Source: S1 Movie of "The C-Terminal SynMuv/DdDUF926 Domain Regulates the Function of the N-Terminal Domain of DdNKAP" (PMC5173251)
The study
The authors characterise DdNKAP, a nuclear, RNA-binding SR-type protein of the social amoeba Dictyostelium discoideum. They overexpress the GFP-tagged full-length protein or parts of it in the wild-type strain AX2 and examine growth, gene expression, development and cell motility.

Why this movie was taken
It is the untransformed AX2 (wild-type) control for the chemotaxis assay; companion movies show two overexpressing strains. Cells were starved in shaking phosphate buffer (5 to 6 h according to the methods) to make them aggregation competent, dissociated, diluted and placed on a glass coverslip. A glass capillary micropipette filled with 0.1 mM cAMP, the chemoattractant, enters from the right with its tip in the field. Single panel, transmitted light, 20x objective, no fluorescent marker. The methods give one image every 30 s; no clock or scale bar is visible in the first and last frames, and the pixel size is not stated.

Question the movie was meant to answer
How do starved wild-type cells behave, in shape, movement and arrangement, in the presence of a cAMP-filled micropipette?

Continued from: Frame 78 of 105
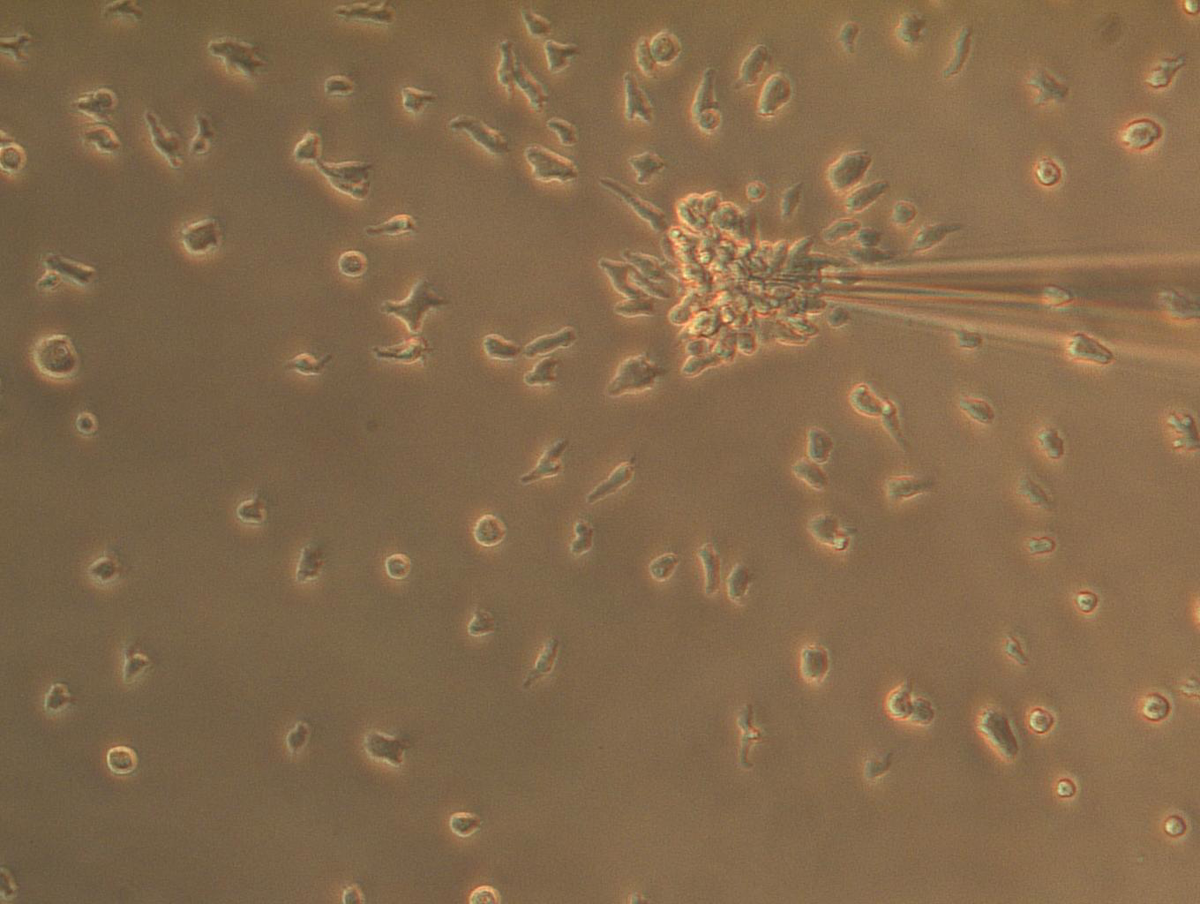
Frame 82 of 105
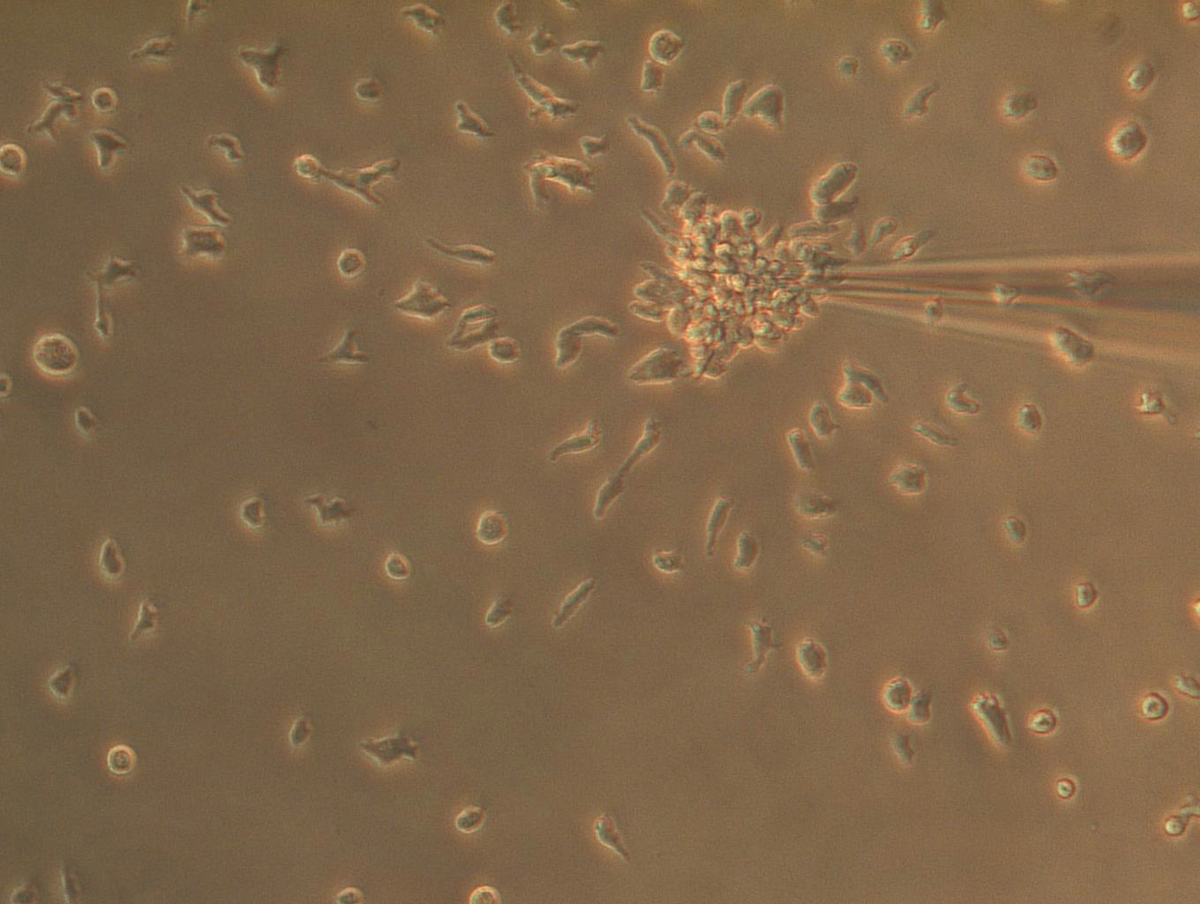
Following is again filling the approaches to the source, but each file is short and some collapse. Over about 2 minutes, a compact cell below and to the left of the mound elongated and caught up with the tail of a slender cell already heading sourceward. Nearer the mound, two neighbours likewise joined into one arched, head-to-tail body. Both followers were moving up-gradient, so a shared path plus end adhesion could suffice, although cAMP from the leader may help.

Farther up and to the left, a slender cell reached the rear of a blunter one, but the two bunched into a compact body that then spread uneven arms. Its followers probably crowd a slow leader and lose a single dominant front.

The mound still gains cells: a star-shaped cell above rounded up and docked, with a slender one now close behind, and the large blunt body at its lower left made contact. Many cells within it look rounded, fitting confinement by neighbours. Several isolated round cells below and to the left have barely moved, so recruitment remains selective.

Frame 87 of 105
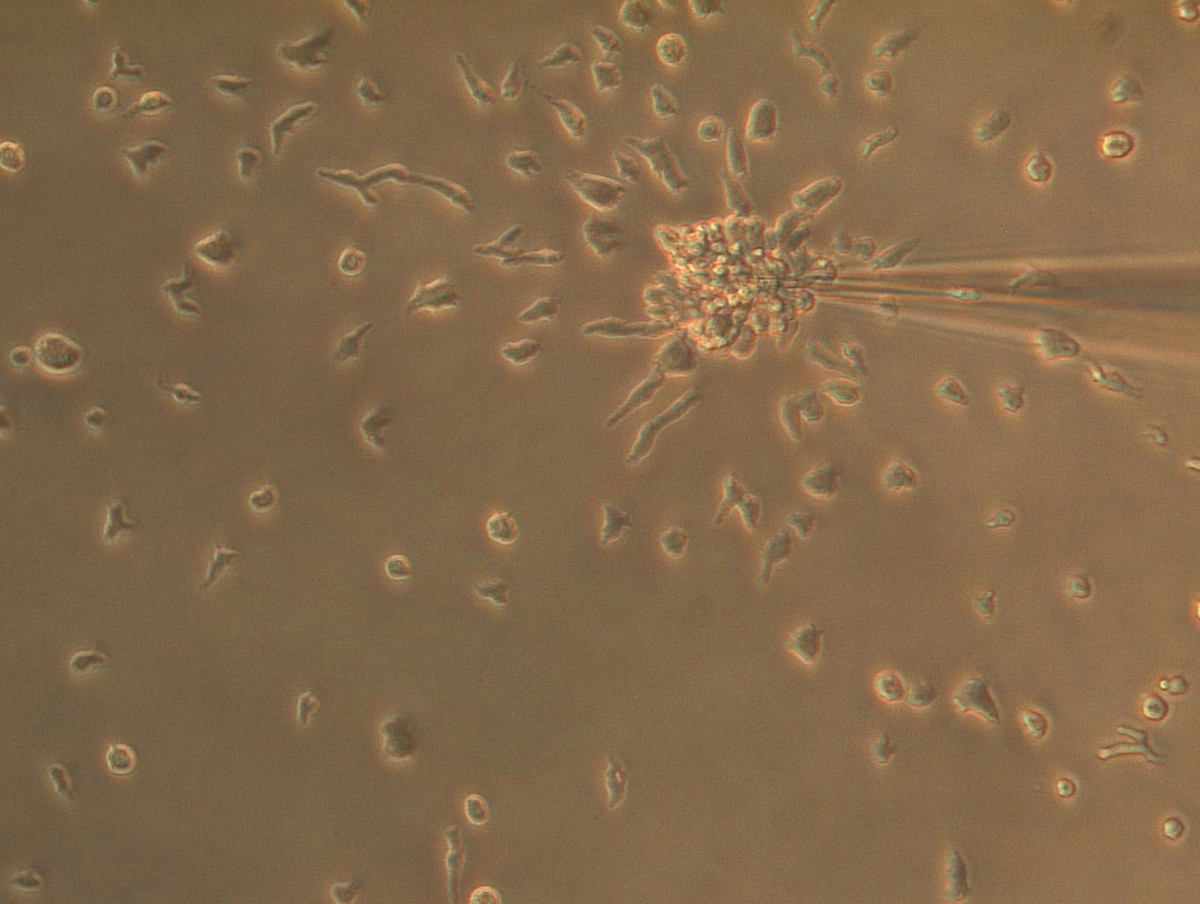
The amoebae are adding short files to the mound's lower left side. Over about 2.5 minutes, the arched body unfolded and attached there as a straight file. The large blunt body docked and rounded up, and a slender cell ran to its rear. Its neck-linked neighbours loosened, rejoined and advanced beside it. Crowding may now make docked cells convenient leaders, with adhesion linking followers; all these paths also run up-gradient.

Above the mound, one slender cell docked with another on its tail. The bunched body that grew uneven arms split into two cells, supporting crowding as a temporary loss of a dominant front.

Far to the left, the branched group's rounded rear cell elongated and the group stretched into a longer, sourceward-leading chain, the best current candidate for streaming. Nearer the mound, a slender cell briefly extended sideways onto a pair, then the contact broke, so crosswise attraction remains unstable. Several isolated round cells still did not move.

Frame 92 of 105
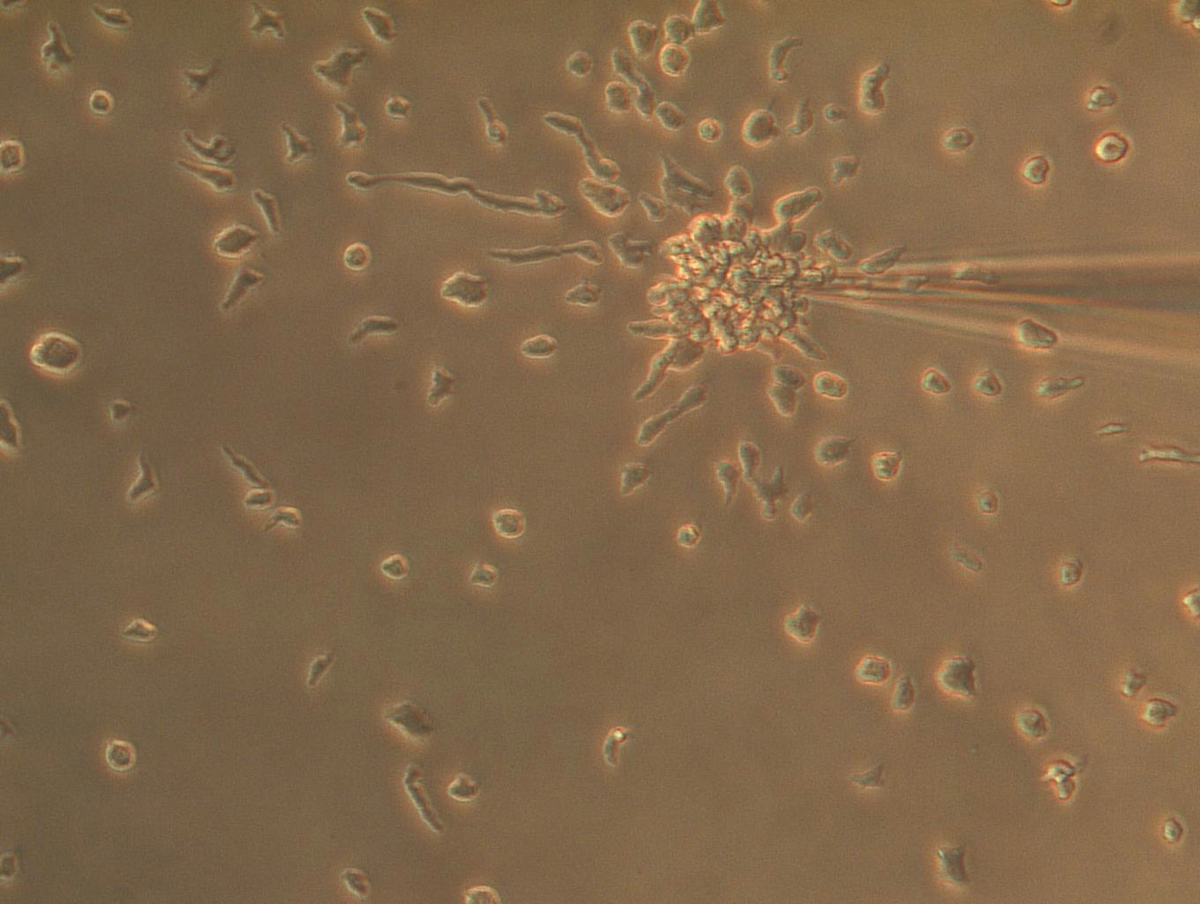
The longest chain is now behaving more like a stream: over about 2.5 minutes it lost its branch, lengthened and stayed joined. Its front ran sourceward while its rear advanced less, so fast leaders were probably stretching the line while adhesion held it. A star-shaped cell ahead moved into its path and became its bulbous front end. Nearby, a branched group straightened into a second file, and above it a slender cell reached the rear of a slow, blunt one.

Relay gains some support at lower left, where a small tailed cell turned off the direct route and ran toward two cells already in contact, forming a short row. Local cAMP could explain this detour, but so could imperfect steering in a shallow gradient.

At the mound, the left and lower-left files shortened inward, the follower on top rounded up, and a slender cell docked below, so compaction and recruitment continue together. Several isolated round cells still barely move.

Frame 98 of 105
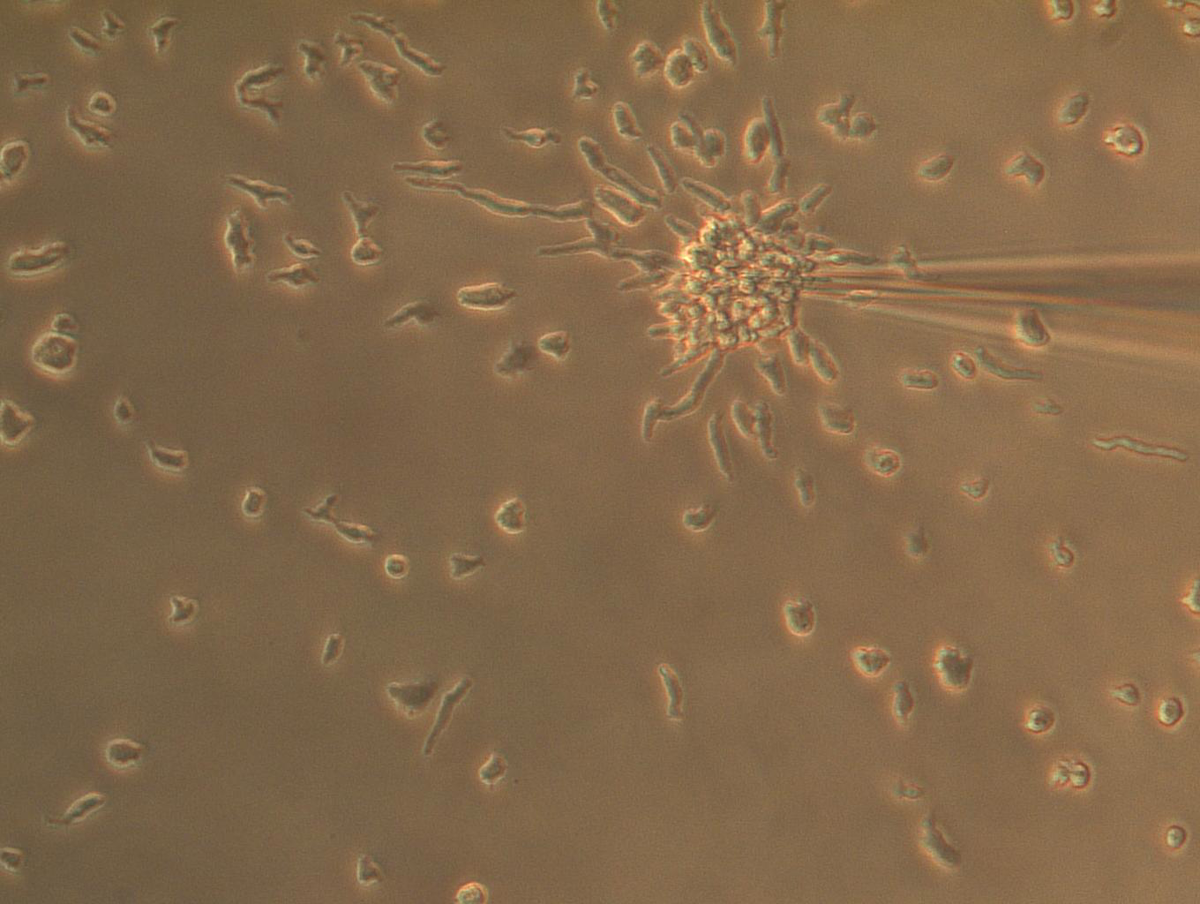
The amoebae went through a strong shared pause and recovery while the long chain became the movie's clearest stream. Near 46 minutes, cells outside the mound were mostly blunt or star-shaped and their sourceward movement dropped to about a quarter of its earlier rate, with paths less directed. Over the next 2 minutes movement recovered, and many cells above and below the mound became slender and pointed inward, restoring a radial fringe. Starved cells in imposed cAMP waves move directionally as cAMP rises and lose direction as it falls (PMC4272253), so a relayed pulse is a good candidate; fluctuating pipette output could act similarly.

The stream's front joined a second file that had itself docked on the mound, so cells form a nearly continuous, branched path to the source. The chain's rear advanced more than its front, shortening the line, while another slender cell drew alongside. Adhesion and perhaps relayed cAMP probably sustain it. At the lower left, a file reached the mound while a newcomer attached to its tail.

The small row farther out, which I took as support for relay, rearranged into a joined pair and left a rounded cell behind. Some isolated cells still barely move.

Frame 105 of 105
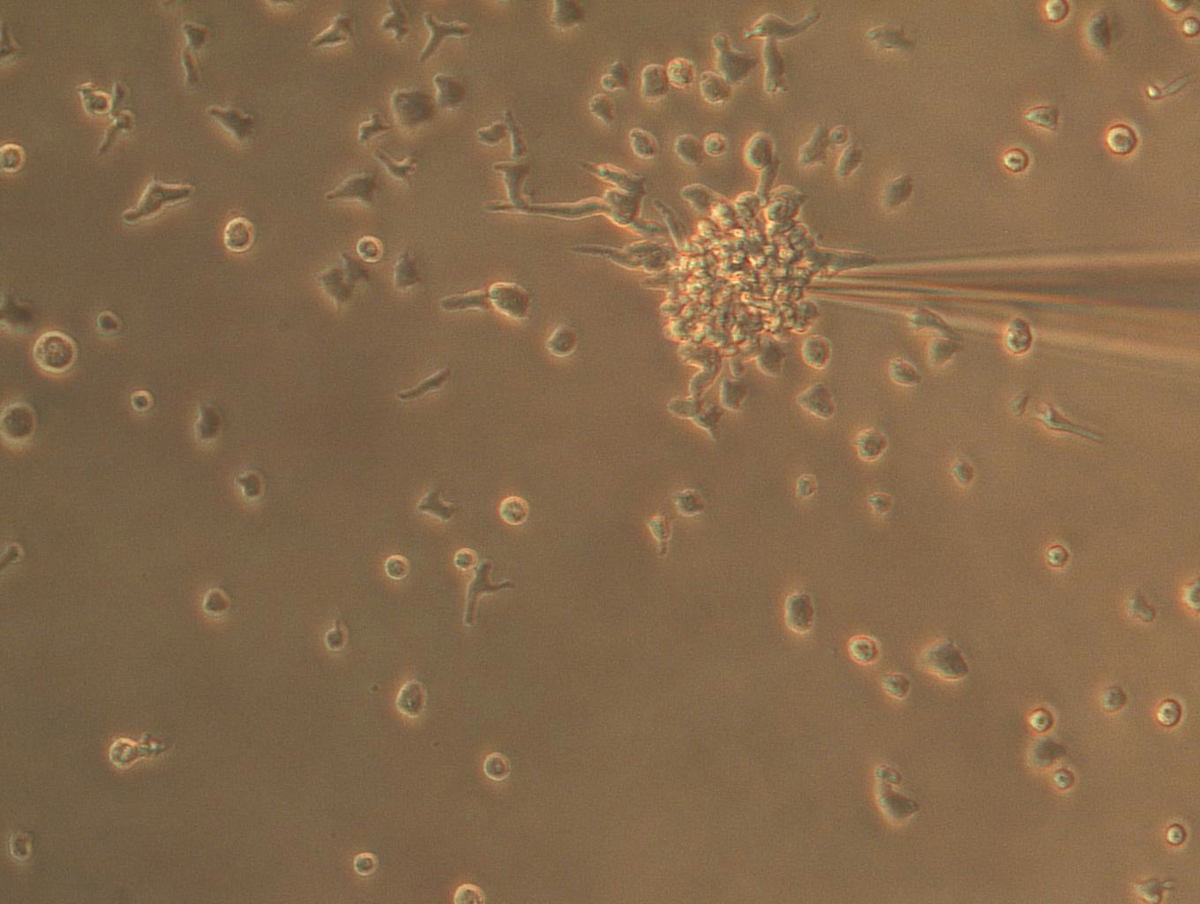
The amoebae have ended another shared run. Sourceward movement was near its maximum at the start, cells stayed slender until about 50 minutes, and then many above, below and far from the mound turned blunt, angular or round; by 51 to 52 minutes net progress had fallen to about a quarter. With the earlier slow phases near 28, 33, 38, 41 and 46 minutes, this looks like a roughly 4 to 5 minute rhythm. Relayed cAMP waves shorten from about 8 to 2 to 3 minutes during aggregation in other work (PMC6478855), so relay is probable, but a pulsing pipette could do the same.

The mound's fringe cells docked or shortened, leaving it denser and only slightly larger. The stream shortened as its front bunched against the mound. The slender cell beside it contracted, then reached sideways onto the stream's tail with another cell behind it, a crosswise join favouring local attraction and adhesion. Below, two files merged into a forked clump at the mound's edge, and to the left a slender cell closed on a blunt cell's rear.

After about 52 minutes, wild-type cells have built one compact aggregate through individual chemotaxis and mostly short-lived files. Many isolated round cells remain unrecruited.

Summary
Starved AX2 amoebae sense cAMP, build one dominant actin-rich front, crawl up-gradient and adhere at the source. From other work, cAR1 signalling, myosin II contraction and cAMP relay underlie these steps; none was imaged directly here.

At 0 min the cells were scattered, angular or round, without shared orientation. By 6.5 min the nearest had reached the tip, and by 10.5 min most trackable cells were approaching. Recruitment was first individual. A head-to-tail file entered the mound by 16.5 min, and an arm fused with it by 22 min. By 30 min elongated cells formed a radial rosette, whose footprint shrank by about a quarter by 32 min, then changed little until the fringe re-formed near 48 min. From about 22 min, bursts of slender, fast, directed movement alternated with pauses across the population. Most files broke, bunched or docked; the clearest stream appeared by 48.5 min and shortened afterwards. By 52 min one dense mound surrounded the tip, while many cells outside it were blunt or round. Times assume 30 s per frame.

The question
Starved wild-type cells elongate, polarise, move toward the micropipette and gather into one compact mound, often following neighbours in short head-to-tail files. The most slender cells moved about four times as fast as round ones, and shape is reversible. Frames 1 to 22 show the change from scattered cells to directed movement, frames 40 and 61 show files and rosette, and frames 98 and 105 show a shared slender phase and its loss.

The movie answers the question clearly for shape, direction and arrangement. It answers only partly for mechanism, because gradient following, relay and adhesion were not separated, and absolute speed needs a known scale. It cannot by itself show any DdNKAP effect; the two overexpressor movies end with longer, more persistent streams, but single movies may also differ in density or starvation stage.

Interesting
1. Movement rises and falls together on opposite sides of the field, with slow phases near 28, 33, 38, 41, 46 and 51 min, and distant cells follow near ones by roughly 40 s. That delay suggests a signal spreading outward, as in cAMP relay, but cAMP diffusing from a pulsing pipette or uneven frame timing could contribute; uneven timing would not explain the matching loss of direction. Confidence is high for shared fluctuation, moderate for the delay, and low for a regular period and for its cause. Test: image a cAMP FRET sensor with a tracer dye in the pipette, and compare ACA-null cells.

2. Some isolated round cells hardly moved while neighbours passed; one below and to the left of the mound stayed in place from frame 14 to 105. They may have low cAR1, be developmentally delayed or be dying. Confidence is high that they persist, low on why. Test: combine a cAR1 reporter with a viability dye and a cell-cycle marker.

3. Files repeatedly joined and broke, with occasional sideways detours (frames 49, 73, 105). Local cAMP may attract cells while adhesion is too weak to hold them, or the imposed gradient may override streaming. Confidence is moderate for transience, low for relay. Test: compare ACA-null and adhesion mutants, and withdraw the pipette.

